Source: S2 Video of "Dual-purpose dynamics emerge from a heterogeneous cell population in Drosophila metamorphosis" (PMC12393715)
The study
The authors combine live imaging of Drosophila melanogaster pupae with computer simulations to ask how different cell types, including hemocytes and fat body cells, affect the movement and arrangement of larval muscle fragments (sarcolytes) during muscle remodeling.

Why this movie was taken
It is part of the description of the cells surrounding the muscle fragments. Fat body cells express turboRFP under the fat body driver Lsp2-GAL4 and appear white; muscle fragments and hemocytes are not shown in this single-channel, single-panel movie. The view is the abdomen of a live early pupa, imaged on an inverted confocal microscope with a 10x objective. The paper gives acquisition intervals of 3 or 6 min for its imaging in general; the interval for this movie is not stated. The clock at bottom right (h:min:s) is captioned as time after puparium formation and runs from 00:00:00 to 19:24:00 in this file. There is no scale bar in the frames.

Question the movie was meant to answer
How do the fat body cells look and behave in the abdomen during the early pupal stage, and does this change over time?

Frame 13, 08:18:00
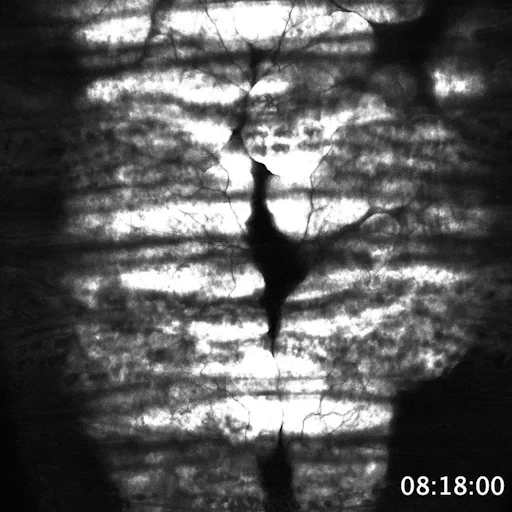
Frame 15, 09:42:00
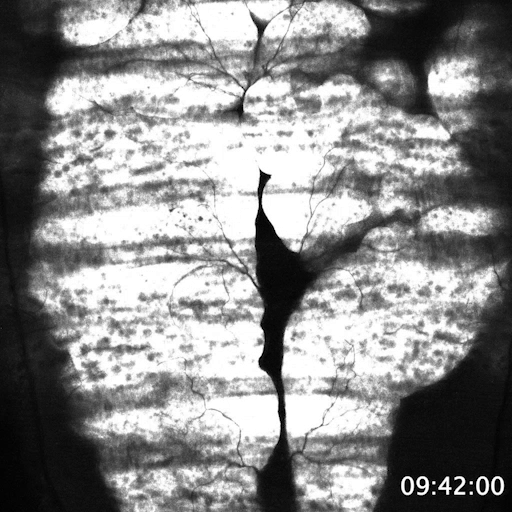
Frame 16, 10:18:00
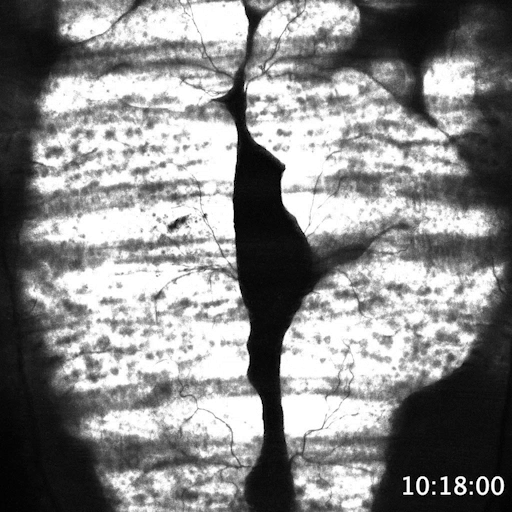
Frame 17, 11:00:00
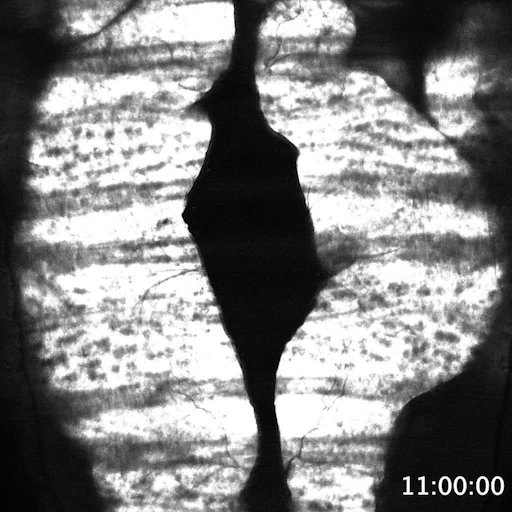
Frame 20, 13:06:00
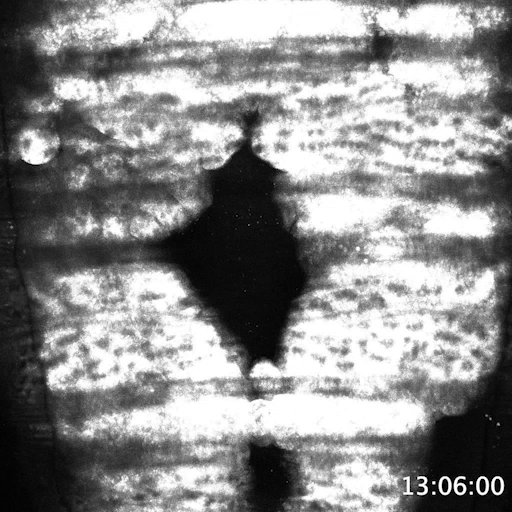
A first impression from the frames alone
A small dark patch in one lobe precedes a sharp corner of the midline opening at about the same place. Seen: dark dots at 09:42 are followed by a jagged dark patch inside the intact lobe at 10:18. The patch is smaller at 11:00, close to the advancing edge, and gone by 11:42. By then the pointed corner of the opening has swept across about that position. The patch shifts outward only slightly, while the lobe edge moves several times farther. Inference: this may be a local thin spot or tear that joins the gap, so lobes would open partly by local failure before any cell is free. Alternatively, an unlabelled attachment in the body wall could make a silhouette and then pin the edge. The notes treated this parting as clean sliding of intact lobes.

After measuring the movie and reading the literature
Dark spot not shown to start tissue corner
In the one fly filmed, a small dark spot really appears in the fat body before the midline gap widens, but it shrinks while still separate and a shallow corner is already present beside it, so nothing shows that the spot was a tear that the gap joined.

What could not be tested comes first: there are no z-planes, no frames between 11:00 and 11:42, and no second fat body animal at this stage. All that follows rests on one patch and one corner.

As the two fat body lobes part before pupal ecdysis, a dark patch does appear inside the left lobe. At 09:42 there are only scattered dots, and Fig 3a, same animal at 10:00, still shows dots and no patch. At 10:18 there is a jagged patch of about 37 by 12 um. At 11:00 it has about a third of that area, and at 11:42 it is gone. It moves 14-16 px outward while the edge beside it moves about 50. That part of the first reading stands, as does the order: the sharp corner comes after the patch.

The proposed link is not supported. A tear that joins the gap should enlarge and leave its mark where they meet. Instead the patch shrinks while about 24 um of mostly bright tissue still separates it from the opening. A corner is already present at that time. The tip then moves to y=207 and y=194, away from the patch row at y=223, and at 11:42 the edge has no local indent at that row.

Three things count against my reading. The early corner is modest: 6% of other edge positions are as deep. It more than doubles in depth, from 6.1 to 14.2 px, in the unseen interval. And the patch, extrapolated, would lie within about 4 px of the edge at 11:42. A late merger therefore remains possible. The right lobe cannot serve as a control, because the blob detector is too unspecific.

Pinning fits poorly, since the edge moves fastest at the corner. The patch moves about like one tracheal arc, and tracheal silhouettes also vanish as the edge passes, so an unlabelled superficial object or pocket is the simplest reading. That is inference; a small closing gap between cells is also possible.

The opening grows about eightfold in area from 09:00 to 11:42, then roughly halves by 13:06. The known abdominal air bubble, expelled at pupal ecdysis, would fit, though air is not marked. Sheets parting and then scattering after head eversion has been filmed, and early intercellular gaps have been measured.

The source paper mentions neither patch nor corner in the parts read; the letter's fat body figure is at 21 h, after dissociation. The patch is real, its cause is unknown, and its role in the corner is unshown.

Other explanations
(a) Local thin spot or tear joining the gap, about 15%.
- For: nearly dark; appears within 18 min (absent in Fig 3a at 10:00). Extrapolated to frame 18 (x about 149) it would be within about 4 px of the edge (x=153), and the corner sharpens in that interval.
- Against: it shrinks about threefold before contact, tissue still bridges it at 11:00, a shallow corner is already there, and at frame 18 there is no indent at its row.
(b) Attachment that pins the edge, about 7%.
- For: a dark dot on a trachea at (204,215) in frame 16 lies near the row of the frame-17 corner.
- Against: the edge moves fastest at the corner row (-51 px at y=215 against -30 at y=150), whereas a pin holding it back would lag; the corner does not stay with the patch row.
(c) Fixed mark on the puparium, about 5%: stationary texture has median displacement 0 to -1 px, but the patch moves 14-16.
(d) Compression or display artefact, about 3%: it is seen in two frames and moves coherently. Saturation does exaggerate its contrast.
(e) Small closing gap between cells, unrelated to the corner, about 15%: it would fit the shrinkage and the known early intercellular gaps (PMC8464599).

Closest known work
PMC8331185 (opened, passages), nearest for the opening: a large abdominal air bubble appears before pupal ecdysis and is expelled. Same: growth then collapse. Differs: no fat body imaging in the passages read.
PMC12772501 (opened, passages), nearest for the tissue: live Lsp2-GAL4 nuclei show fat body cells in two lateral sheets, moving slightly apart, then spreading after head eversion; bicellular and tricellular gaps quantified in larval knockdowns. Differs: no patch or corner in the passages read.
PMC8464599 (opened, passages): intercellular gaps at 7 h APF and about 39% dissociation at 10 h in dissected fat body. Differs: no link to lobe parting.
PMC10560556 (opened, passages): pupal hemocytes, nothing on dark patches in the passages read.
PMC6113741 (abstract only): later motile fat body cells.
Left as new: only a single transient dark patch of unknown nature. No mechanism is left standing as new.

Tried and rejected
- Field-wide template matching gave medians near zero because fixed stripes dominate; local matching after row-median removal recovered the patch and an arc. Single dots could not be tracked (NCC 0.4-0.5), so whether the dots fuse into the patch is undecided. No credible match for the patch in frame 18 (NCC 0.42-0.49).
- Right-lobe control: its corner drifts anteriorly, y=167 to 123. I first said no patch preceded it; I withdraw that. The strict detector missed the known patch at frame 17. A looser one finds it in frames 16 and 17 but also 57-97 blobs per frame, including several near the right corner, so it cannot show that patches are absent.
- The corner script failed on its first run and was fixed.
- Searches found no direct match for fat body tears, holes or tethers.
- "not real" refers to the proposed patch-to-corner link, not to the patch.

